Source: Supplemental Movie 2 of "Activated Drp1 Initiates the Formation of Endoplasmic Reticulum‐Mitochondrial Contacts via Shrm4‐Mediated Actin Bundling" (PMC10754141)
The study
The authors use cultured vascular smooth muscle cells (VSMCs), rats and mice to study how low oxygen and loss of blood affect mitochondria and their contacts with the endoplasmic reticulum, and test what the proteins Drp1, Shrm4 and INF2 do in this.

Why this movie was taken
It is part of a time course of mitochondrial shape and behaviour at different durations of hypoxia. It shows VSMCs after 1 h of hypoxia (oxygen below 0.2%); a separate movie shows the normal condition. No gene manipulation is stated for this movie. Red marks mitochondria; the methods describe MitoTracker Deep Red, though the related figure legend says immunostaining. Single-channel confocal time-lapse of 2D images, one panel, with black bars on both sides that are not part of the field. Images were taken every 15 s according to the methods; the file repeats frames (about 55 distinct of 243). No clock or scale bar is visible in the frames checked.

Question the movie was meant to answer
What do mitochondria do over time in cells after 1 h of hypoxia, and does their shape or connectivity change?

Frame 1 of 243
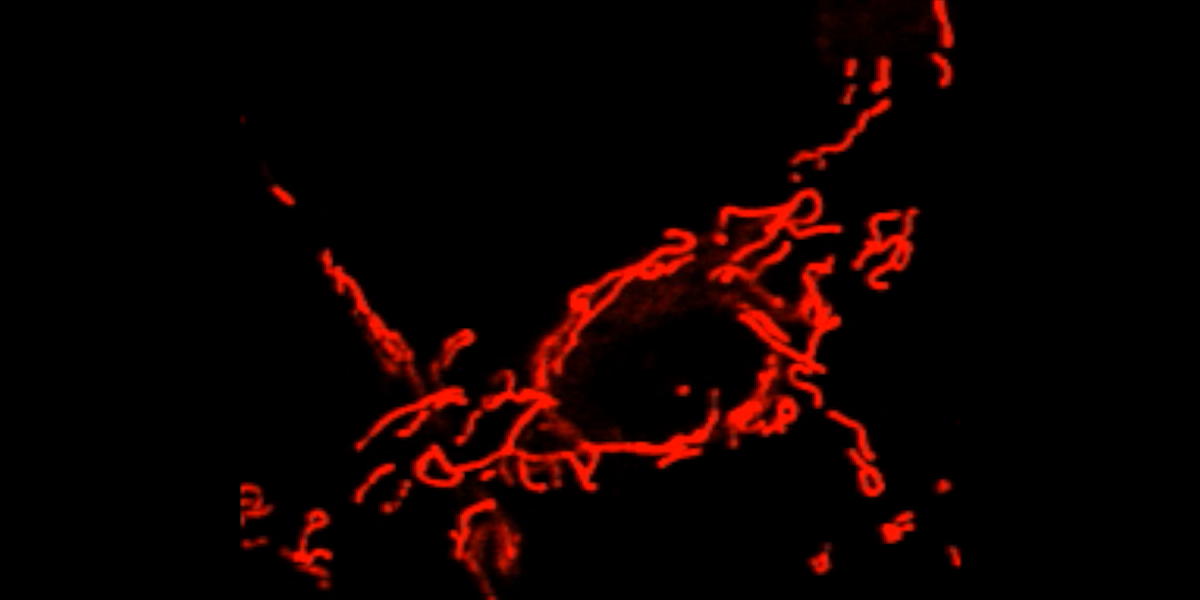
This vascular smooth muscle cell holds its mitochondria in a network around the nucleus, the large unstained oval, with strands running out into its processes. Such networks normally turn over: mitofusins and OPA1 join tubules, Drp1 cuts them where the endoplasmic reticulum wraps and pre-constricts them, helped by INF2-driven actin, and motors pull them along microtubules. Oxygen is the final electron acceptor of respiration, so below 0.2% oxygen electron transport should slow. In other cells, such stress often shifts the balance toward fission. The movie asks whether that shift shows after 1 h.

At this moment the network is still largely tubular. Long, thin, sometimes branched mitochondria line the nuclear edge, so wholesale fragmentation has not happened. Some mitochondria curl into hooks and closed loops, and the cell periphery holds short rods and small clumps, some perhaps in neighbouring cells. Rings are known from hypoxic or oxidative stress, but a single frame cannot tie them to hypoxia here, and some gaps may be tubules leaving the optical section. If the dye is MitoTracker, whose loading is favoured by membrane potential, the strong staining suggests these mitochondria were polarised when loaded; it does not measure potential now.

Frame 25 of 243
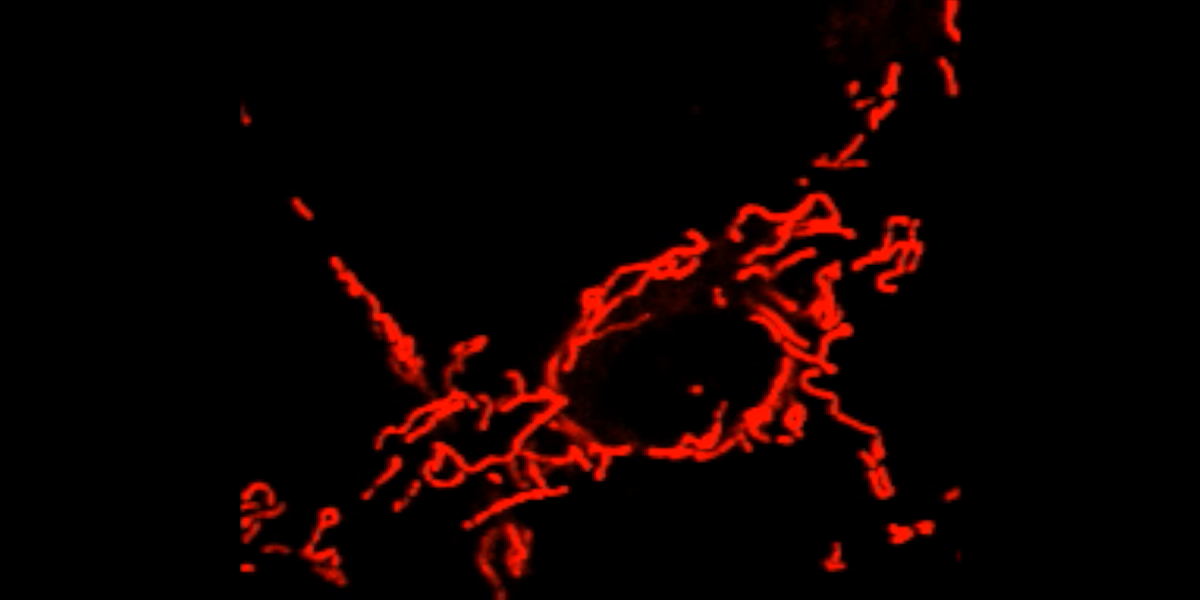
The mitochondria are remodelling in both directions, with apparent breaks and joins but no collapse of the network. Below the nucleus, a long tubule that was continuous now has a gap, and the wavy strand beyond the outer tangle, perhaps in a neighbouring cell, has split into shorter pieces. Both fit fission, probably Drp1 constricting tubules at endoplasmic reticulum contacts. Beyond the opposite nuclear edge, two segments that were separated now form one unbroken strand, as fusion or end-to-end contact would produce. Separating those two needs a test of shared matrix content, which this single stain cannot give.

A thin tubule now reaches over the nuclear edge and a straight one lies below the network. Motors may have pulled them out along microtubules, but only one new image, 15 s by the stated interval, separates this view from the first. The whole field shifted and the perinuclear haze changed, so a focus change could also reveal whole tubules or create gaps. Most tubules keep their length and several loops persist, and the number of separate pieces has not risen, so net fragmentation is not evident yet.

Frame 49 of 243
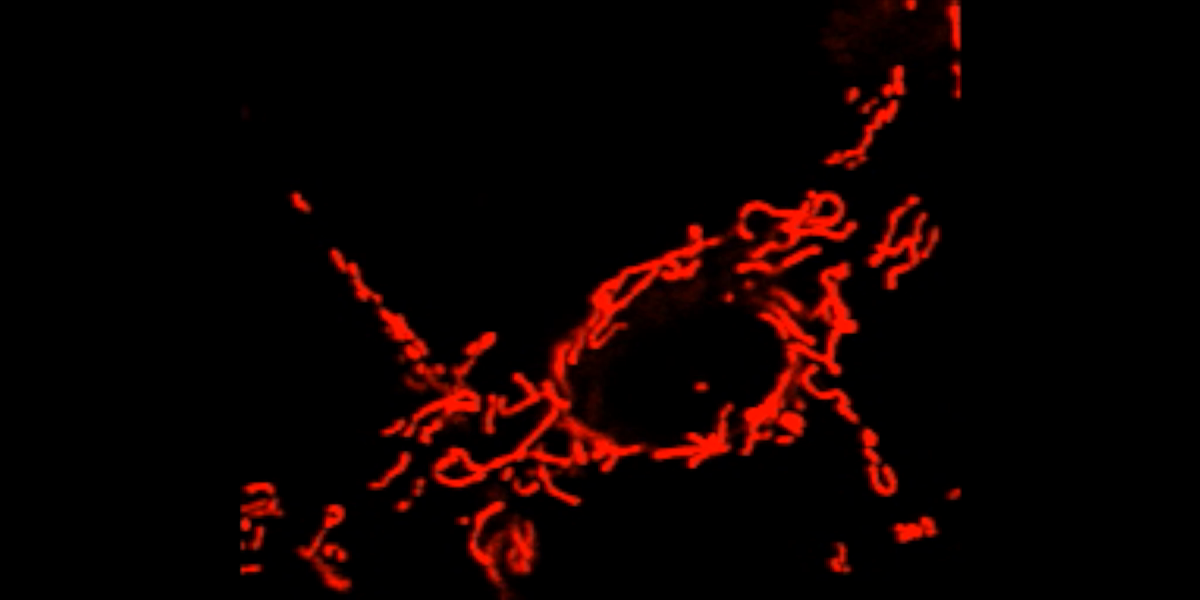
Breaks and contacts both continue, and several peripheral tubules are now shorter, which hints at a local tilt toward division. Again only one new image separates the two views, so all of this happened within about 15 s if the stated interval holds. On the far side of the nucleus, the tubule running outward has lost its link to its tip, which now sits apart as a bead and a small, partly open ring. On the opposite side, the paired strands have shed short end pieces. Drp1 constriction probably produces such cuts, but nothing here reports Drp1.

The straight tubule below the network is gone, leaving a hook and shorter segments that could be its fragments or different mitochondria moving into focus. The tubule over the nuclear edge has pulled back into a short hook, consistent with motor-driven or elastic retraction.

The gap below the nucleus persists, strengthening the fission reading there. Pieces of the strand beyond the outer tangle again look continuous, so their earlier separation need not have been lasting fission. The long branched tubule with its terminal loop survives, so the core network remains connected.

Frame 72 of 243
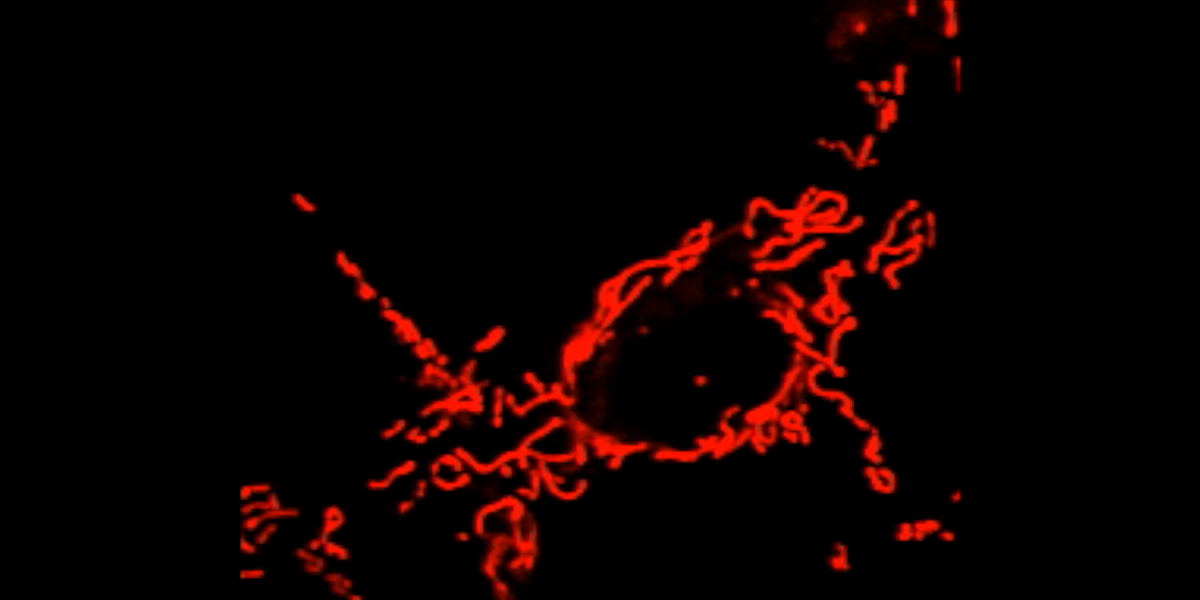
The network loses connections this time, and the long branched tubule that had held together is now in pieces. Its terminal loop has become a separate, nearly closed ring beside a free tubule end, and one of its two inner branches no longer reaches the mitochondria at the nuclear edge, while the other still runs that way. Fission at both places, probably by Drp1, would explain this, although a tubule that had only crossed itself could also slide apart.

On the far side of the nucleus, a strand has separated into a small loop and a branched piece, and the strand beyond the outer tangle has parted again. In contrast, the outward-running tubule that had lost its tip has regained contact with the nearest tip fragment, leaving only the terminal ring apart. Below the nucleus, a straight tubule has bent into a U without shortening, so curling need not involve a cut. Tubules bunched at the nuclear edge may be overlapping rather than fused.

Many long tubules remain, so this is selective disconnection, not wholesale fragmentation. One new image, about 15 s later, carries the whole change.

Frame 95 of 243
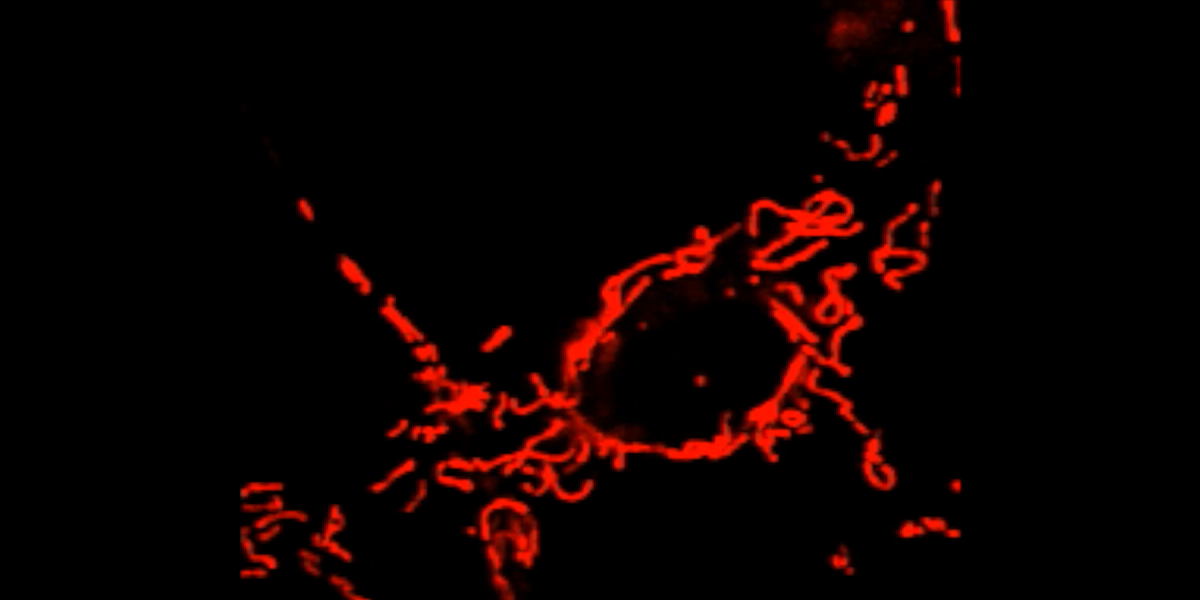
Some of the network's lost connections return, although separate pieces become more numerous overall. The separate ring below the nucleus has opened into a hairpin, and one limb now runs into the long tubule beside it. On the far side, the small ring at the tubule's tip again meets its stalk, and two parallel tubules now meet at one end. In the long thin process on the other side of the cell, neighbouring beads have become longer rods, but with clear gaps between them.

Mitofusin- and OPA1-driven fusion could produce these joins, as could end-to-end contact or tubules shifting into focus. Remodelling is not one-way: among the tubules beyond the nucleus, one loop has closed while an outer rod has moved away. Motor pulling along microtubules could explain that movement.

This cell now shows about 27 separate pieces, against about 18 at the start, with nearly the same amount of stained mitochondria. Connections are being both made and lost, but the balance is starting to favour separation, mostly away from the nucleus.

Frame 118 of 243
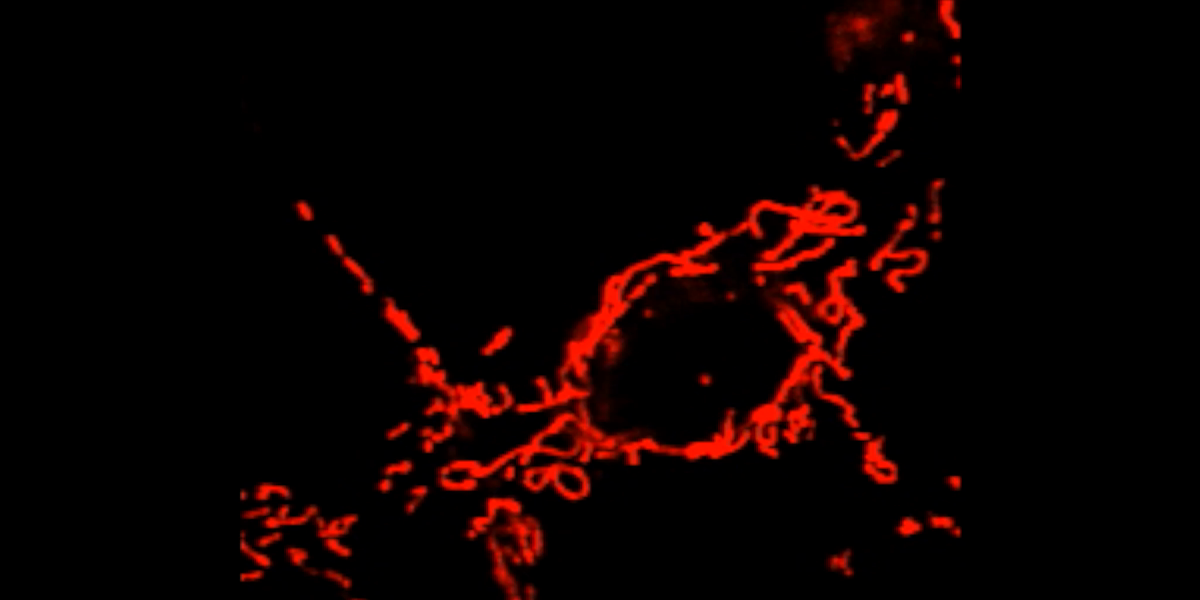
The mitochondria change shape mainly by curling and uncurling, while short outlying ones tend to divide. Below the nucleus, the hairpin that had opened has closed into a ring at the end of its long tubule, and the hook beside it has curled into a second loop. Across the nucleus, an outer loop has opened into an S. Closing and reopening like this fits flexible tubules touching their own ends better than permanent self-fusion. Rings are known from hypoxic stress elsewhere, but these give no clear evidence of progressive ring formation.

Near the base of the process, a straight rod has become a shorter piece plus a dot, and a thick mitochondrion farther along it now appears as two thinner ones. On the far side, the stalk of the small terminal loop has thinned and pinched off a short bead. These fit fission, probably by Drp1, though rods tilting out of focus could look similar. Meanwhile, the strand along the upper nuclear edge now reaches the outer tangle, by fusion, contact or a focus change. The perinuclear network stays tubular, so fragmentation remains local.

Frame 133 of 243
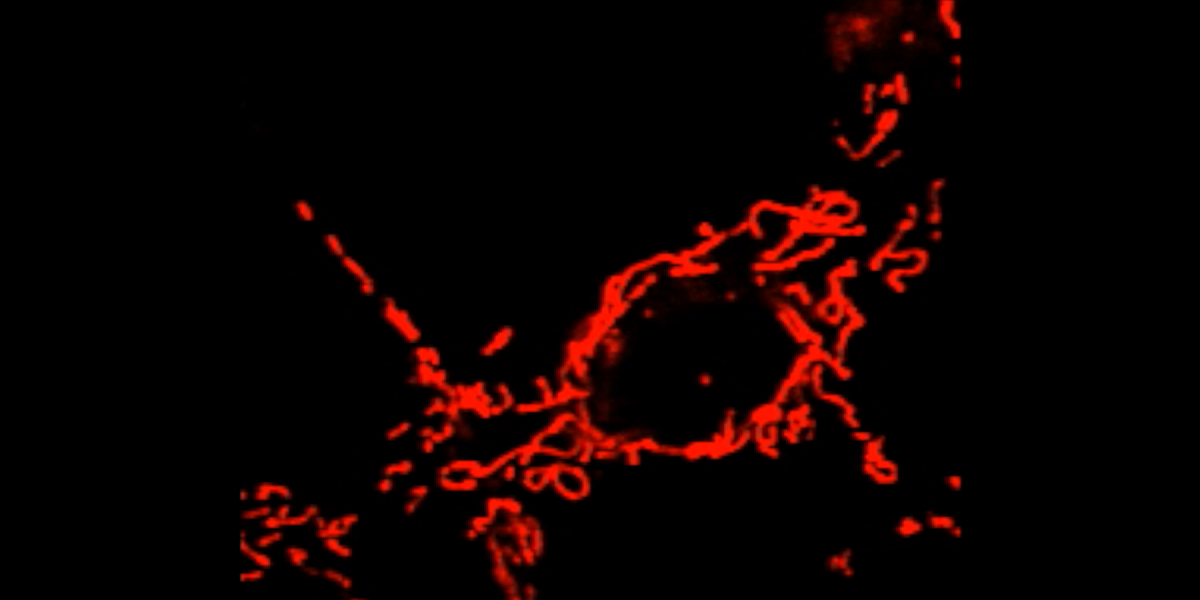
The mitochondria show no change over this interval: every tubule, loop and free end keeps its place, from the two rings below the nucleus to the row of rods in the upper process. This almost certainly reflects one repeated image rather than a pause in the cell, because even mitochondria that are not dividing or fusing normally jitter and bend, and here the smallest dots and the faint perinuclear haze stay fixed too.

The stillness therefore says nothing about whether hypoxia has slowed mitochondrial movement, fission or fusion. Nor does it show that the rings and the recently separated pieces near the base of the process are stable, since they have not been sampled again. The state remains as in my last note: a largely tubular network around the nucleus, with short rods farther out.

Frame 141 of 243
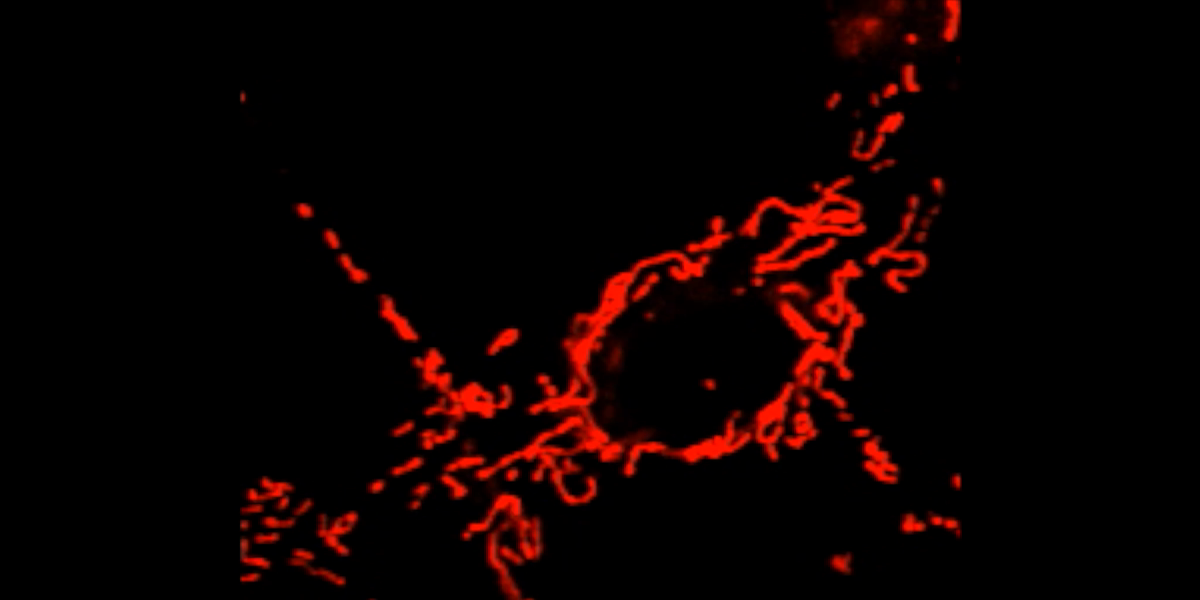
The network loses connections again, and this time simple uncurling does not explain all of it. The ring ending the long tubule below the nucleus has become two short, separate rods lying beside a free tubule end. An uncurling loop would leave one longer piece, so at least one cut at the loop is likely, probably by Drp1 where endoplasmic reticulum crosses, though a loop partly tilted out of focus could look similar. The neighbouring large ring has instead opened into a hook still attached at one side, which fits a flexible tubule releasing its own tip.

Other links also fail: the strand along the upper nuclear edge has parted from the outer tangle, so the join I noted there was brief or only contact. Beyond the nucleus, an outer rod has become a row of dots, and the already thinned stalk of the small terminal loop is now a string of separated beads. With faint links counted as joins, the cell's separate pieces rise from about 26 to 38 while its stained area falls only about 5%. Part of that could be thin bridges fading below detection. Long perinuclear tubules persist, so division still looks selective, and strongest toward the periphery.

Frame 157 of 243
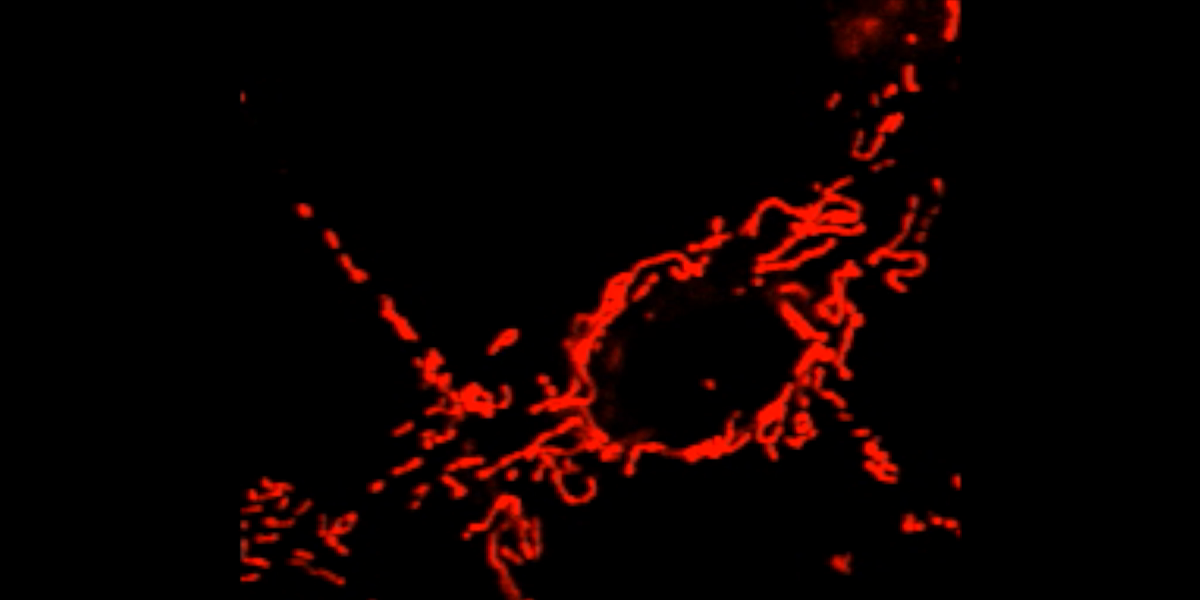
The mitochondria show no biological change over this interval: the open hook below the nucleus, the gap in the strand along the upper nuclear edge, and the row of dots beyond the nucleus all stay exactly as they were. Even the faint out-of-focus haze inside the nuclear outline is unchanged, so this is almost certainly the same image held again, not mitochondria stalled by lack of oxygen.

The disconnections in my last note therefore still rest on a single sampled moment. Several earlier breaks in this cell rejoined or proved to be only lost contact, so whether these were lasting cuts, probably by Drp1, depends on whether the pieces move independently in the next new image. For the same reason, my statement that division is strongest toward the periphery should be read as tentative, because thin outlying rods also slip out of focus most easily.

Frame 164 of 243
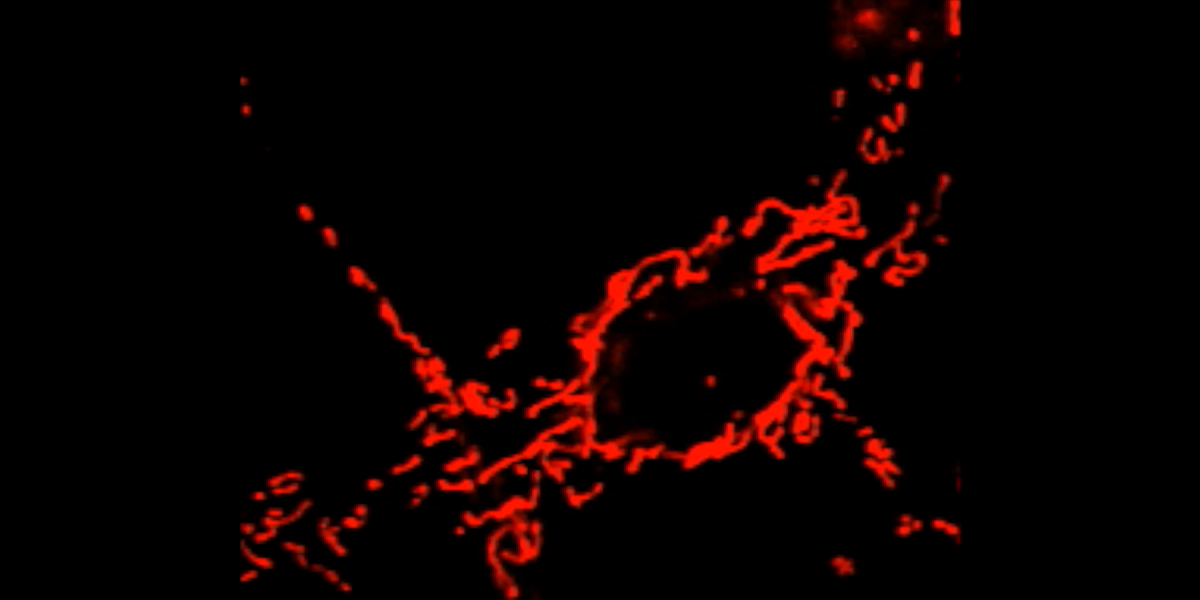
The cell's mitochondria are remodelling both ways again, and the clearest step is a loss of connection. The hook below the nucleus, still joined to its tubule before, is now a short curved piece lying apart from the stump. Ring, attached hook, then free piece is a sequence that fits a tubule unrolling and then being cut, probably by Drp1, though a connecting stretch leaving focus remains possible.

Other mitochondria lengthen. In the long process, a thick rod now has a thin tail reaching toward the clump at its base, as motors pulling along microtubules could produce. Nearby, an isolated rod has narrowed into a bead and tail, which may be constriction without completed division.

The two rods left by the neighbouring loop have shifted and turned but still lie apart from the tubule's free end. Separation that persists while the pieces move independently supports a real cut there. The outer dots beyond the nucleus form a faint thin rod again, so those gaps probably reflected thinness or focus rather than division. The perinuclear network remains tubular.

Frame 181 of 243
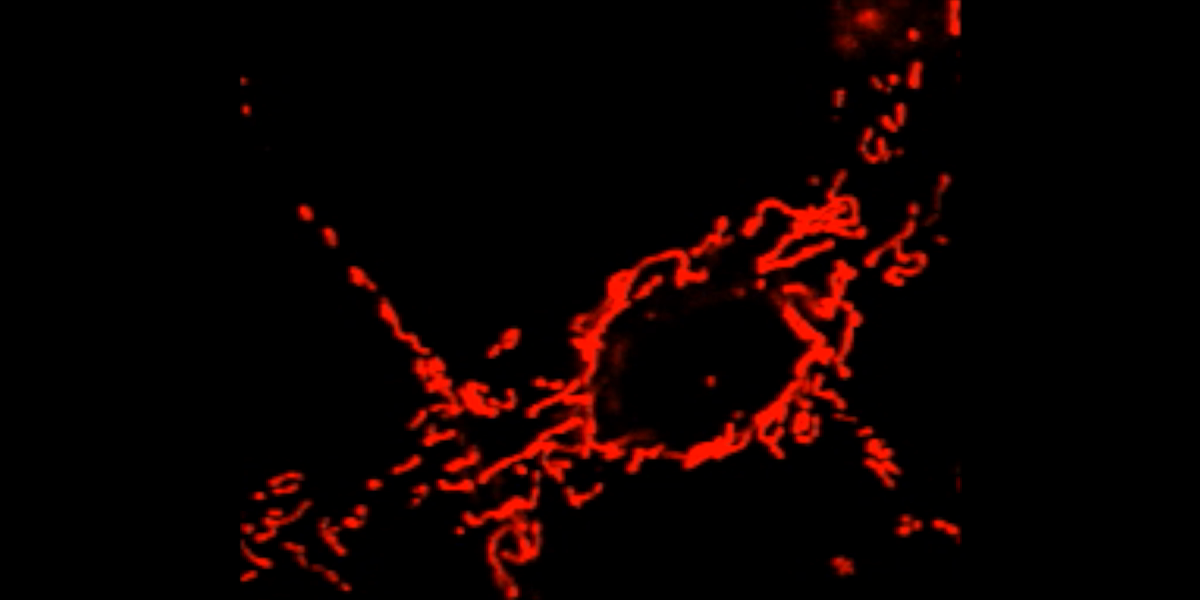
The mitochondria show no biological change over this interval. The free curved piece below the nucleus, the two rods beside it, the bead-and-tail rod near the process base and the thin tail on the thick rod all keep their exact shape and place. Even the lone dot inside the nuclear outline, probably a small mitochondrion above or below the nucleus, does not jitter, so this is almost certainly one image held again rather than organelles immobilised by low oxygen.

The possible cut that freed the curved piece therefore still rests on one sampled moment. A lasting division, probably by Drp1, would let the piece drift independently of its stump, whereas a stretch that had only left focus would reappear between them. Likewise, the bead-and-tail rod may either finish dividing or relax back into a rod. For now the state is as before: a tubular perinuclear network with shorter mitochondria farther out.

